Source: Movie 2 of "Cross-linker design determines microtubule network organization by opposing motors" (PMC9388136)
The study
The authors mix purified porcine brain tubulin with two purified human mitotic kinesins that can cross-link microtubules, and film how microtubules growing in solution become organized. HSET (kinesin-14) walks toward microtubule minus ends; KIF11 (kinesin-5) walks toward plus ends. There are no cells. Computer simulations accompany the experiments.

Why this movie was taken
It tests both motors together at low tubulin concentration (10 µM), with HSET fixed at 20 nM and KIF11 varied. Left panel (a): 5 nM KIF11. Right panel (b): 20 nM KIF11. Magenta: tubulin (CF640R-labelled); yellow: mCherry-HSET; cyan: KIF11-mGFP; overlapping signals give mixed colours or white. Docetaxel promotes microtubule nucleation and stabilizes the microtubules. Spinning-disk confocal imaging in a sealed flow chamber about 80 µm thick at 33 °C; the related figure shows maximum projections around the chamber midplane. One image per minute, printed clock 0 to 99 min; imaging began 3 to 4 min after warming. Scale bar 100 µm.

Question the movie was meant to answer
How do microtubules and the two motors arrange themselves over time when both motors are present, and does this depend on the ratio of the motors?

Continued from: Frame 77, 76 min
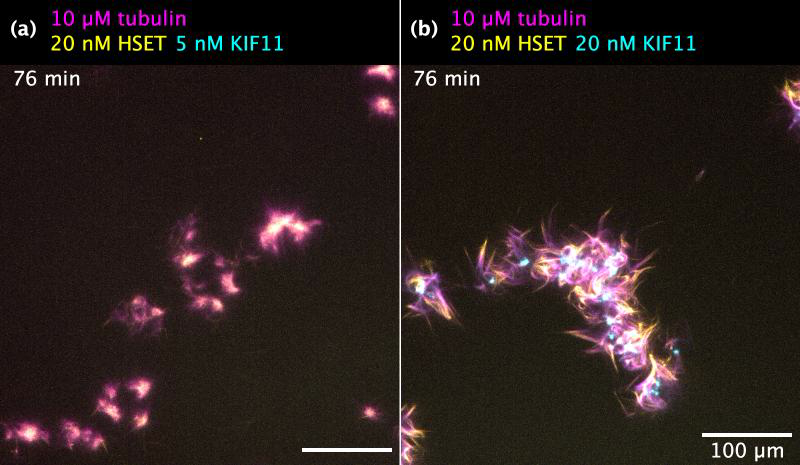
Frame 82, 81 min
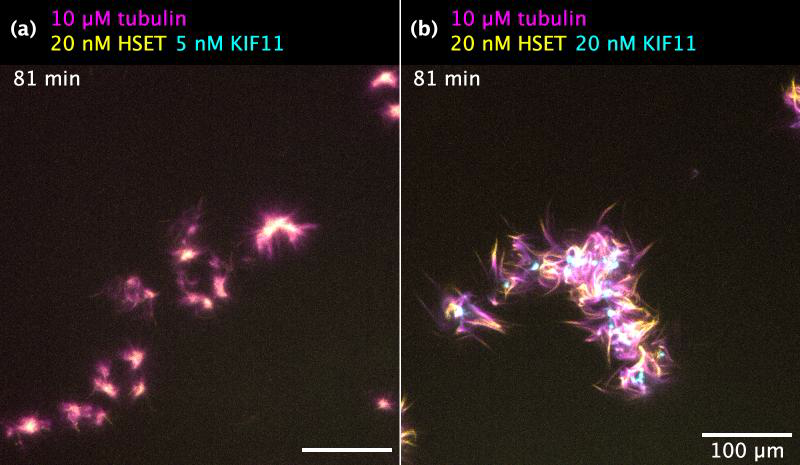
With 20 nM KIF11, the microtubule network now contracts as one long arch, shortening along its whole length. The KIF11 foci at its extremes, in the small star and the newcomer, come from about 220 to 180 µm apart, and foci within the body close in similar proportion, from roughly 100 to 85 µm. Opposed inward movement of the two ends, with the middle shrinking too, again points to motors sliding shared bundles all along the arch rather than to one flow pushing its ends. The stars' foci continue to approach each other, from roughly 43 to 39 µm. Foci and outward HSET-rich bundles persist.

The next KIF11-cored cluster travels nearly 50 µm but closes only about 20 µm on the small star, because its path passes alongside. This looks like flow, and no firm bridge is visible, so the faint thread I suggested remains unsupported.

With 5 nM KIF11, the largest clump now shows fine bundles fanning from a bright arched core, which fits focused filament ends, though rotation or refocusing could reveal them. The other clumps mainly drift, though the row they form closes up slightly.

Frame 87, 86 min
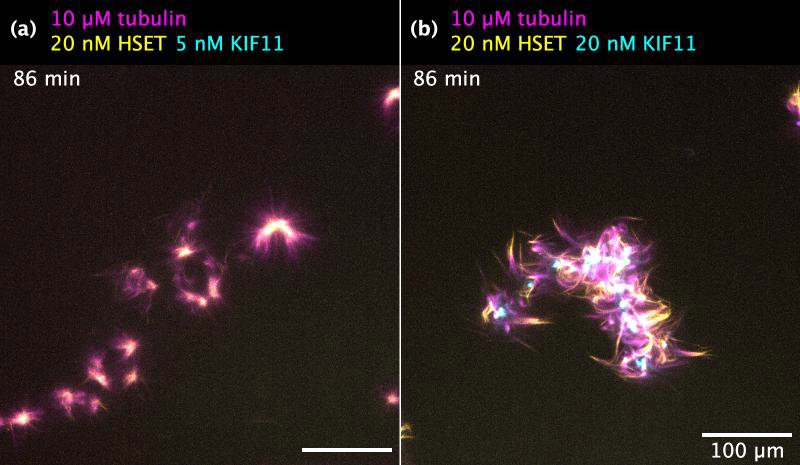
With 20 nM KIF11, the microtubule arch keeps pulling its ends together: the outermost KIF11 foci, in the small star and the newcomer, come from about 180 to 150 µm apart. The star end outruns the middle, which travels the same way, while the newcomer end folds up toward it. Drift therefore explains part of the motion but not the shortening. The two stars' foci stay about 38 µm apart, and the larger star gains little on the body; most of the shortening is inside the body, where foci close from about 75 to 60 µm, and between body and newcomer. The free cluster turns and closes from roughly 58 to 44 µm on the small star; faint bundles now nearly meet, but flow still suffices. A long HSET-tipped bundle also projects from the newcomer's side, probably swung into view.

With 5 nM KIF11, the largest clump hardly moves while its core sharpens into a smooth, HSET-bright arch with tubulin-rich bundles radiating out, strengthening the case for focused ends. The weak KIF11 signal peaks in such HSET-bright cores too, although display saturation makes its amount uncertain, so here the motors are not visibly segregated. If HSET marks minus ends, these probably lie inside, opposite to the KIF11-cored structures, though rotation could contribute and polarity is unseen. Three HSET-bright foci along the ring-like clump also crowd together, the outer two from about 32 to 26 µm apart.

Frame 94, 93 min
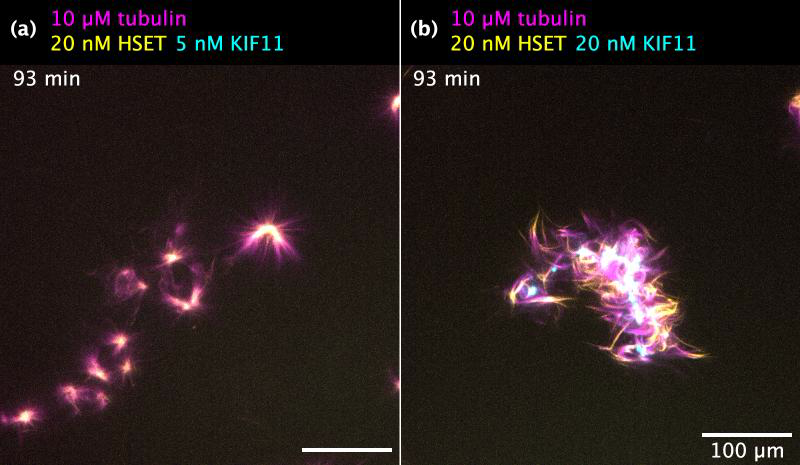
With 20 nM KIF11, the microtubule arch is still pulling itself together, but at about half its earlier rate. The outermost KIF11 foci, in the small star and the newcomer, come from about 150 to 130 µm apart. The whole arch drifts, and the star end also swings toward the body. Denser cross-linking, or fewer free filaments left to slide, could explain the slowing. The outlying cluster follows and closes on the small star from roughly 44 to 35 µm, its HSET-rich bundles almost meeting the star's leg. Closure without overtaking now makes a pull plausible, though flow remains possible. KIF11 foci remain distinct, with HSET-rich arms outside.

With 5 nM KIF11, the row of clumps shortens slightly, from about 350 to 340 µm, as the gap between its two halves narrows from about 121 to 108 µm. Faint threads join some neighbours, so sparse bridging may exist after all, though sheared flow could do the same. The ring-like clump gives clearer evidence of pulling at short range: its three HSET-bright foci run together into one V-shaped patch. The largest clump keeps its HSET-bright core and radiating tubulin-rich bundles, so its focused organization is stable.

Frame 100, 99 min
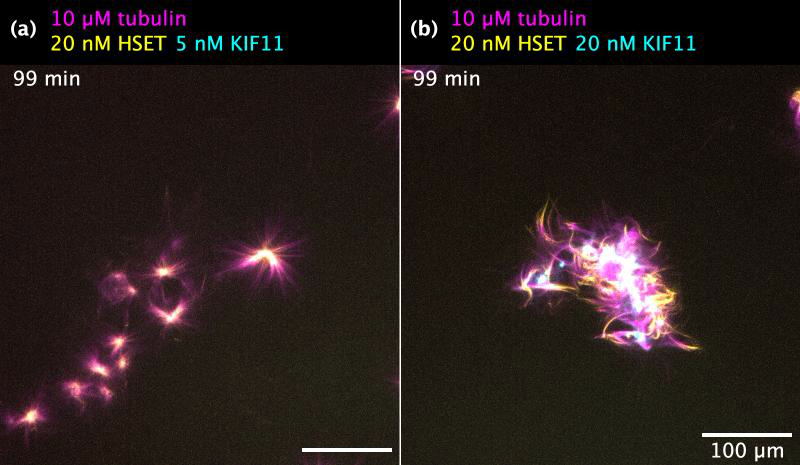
With 20 nM KIF11, the microtubule arch ends the movie still contracting, at a slightly slower rate. Its outermost KIF11 foci come from roughly 130 to 117 µm apart, mostly as the newcomer end folds up and the star end edges inward. The outlying cluster closes on the small star from about 35 to 28 µm, overtaking it slightly, which favours a motor-driven pull. KIF11 foci and outward HSET-rich bundles persist.

With 5 nM KIF11, the row shortens from about 340 to 320 µm, mainly in its middle, where the gap between its halves falls from about 108 to 93 µm with faint threads across it; the largest clump gains nothing on its neighbours. The HSET-bright foci on opposite sides of the ring-like clump also close from about 55 to 48 µm. That supports weak pulling through sparse bundles, though tilt or sheared flow could contribute.

So between these two mixtures both connectivity and internal order differ: low KIF11 leaves mostly separate HSET-focused clumps, linked late and sparsely, while equal motors build a contractile network with KIF11-rich centres. Polarity was never seen directly.

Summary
Docetaxel helps tubulin form stable polar microtubules, which two cross-linking motors, HSET (minus-end-directed) and KIF11 (plus-end-directed), pull together. Both mixtures begin without visible order. HSET-decorated threads appear by 2 min and gather into clusters from about 7 min, with tighter clusters at 20 nM KIF11.

With 5 nM KIF11, filaments form branching chains by 14-18 min, which contract into separate clumps by 25 min. Late on, several clumps sharpen into HSET-bright foci with radiating tubulin-rich bundles, clearest from 81-86 min. From then on, three foci within one ring-like clump run together, and the row of clumps closes up slowly, with faint threads between some of them.

With 20 nM KIF11, clusters merge locally but stay scattered until about 29 min, form beaded chains by 36-38 min and fuse into bars by 42 min. A branched network then draws in its neighbours. KIF11 foci surrounded by HSET-rich bundles become recurrent from about 50 min. The network's outermost foci close from about 220 µm apart at 76 min to 117 µm at 99 min, at first about 6-8 µm/min and finally 2, with the body shortening as well as the ends between 76 and 86 min. Drift delivers some clusters, but shortening within linked structures points to motor-driven sliding, which probably continues past the end.

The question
Partly answered. The motors do arrange microtubules differently in the two mixtures. At 5 nM KIF11, mostly separate, aster-like clumps have HSET-bright centres (99 min), and the weak KIF11 signal peaks in the same foci. At 20 nM, the motors occupy separate places within a connected, contracting network: KIF11 in discrete foci, HSET along outward bundles and their tips (58 and 71 min). The 42 min frame shows the difference in connectivity, although by 99 min much of the network's centre is too bright to separate the motors. Polarity is never seen directly, only two ratios with one field each are shown, and total motor rises along with the ratio, so ratio alone is not isolated. Connectivity also depends on more than the ratio: in another movie of this study, 40 nM HSET with 5 nM KIF11 at 15 µM tubulin makes a connected network.

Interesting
1. HSET lies at the centre of clumps at low KIF11 but toward the outside at equal motor. KIF11 may gather plus ends inside, leaving minus ends outward; KIF11 alone makes asters read as plus-ends-inward at low tubulin in other work (PMC6198040). At 5 nM, KIF11 seems to be held in the HSET foci instead, perhaps because it is too scarce to build centres of its own. The rearrangement is clear; the polarity is a guess. Polarity-marked microtubules or a plus-end tracker such as EB1 would test it, with total motor held constant.

2. Long-range contraction starts later with more KIF11, yet yields the more connected network. Early contraction may break links before filaments are long enough to bridge the gaps. The timing is clear within these fields, the cause uncertain, and flow differs too: the 20 nM field drifts at up to about 19 µm/min before and during chain formation. Adding KIF11 at different times, or varying microtubule length, with replicates, would test it.

3. Outer HSET-rich bundles at 20 nM KIF11 are often curved, whereas those of the largest 5 nM clump are nearly straight (99 min), as are the arms of asters made by HSET alone at 35 µM tubulin in another movie of the study. Opposing motors may bend bundles under load, though flow or bundle thickness could matter. Confidence is low to moderate. Severing bundles with a laser, or inhibiting KIF11 late, should show whether they straighten.

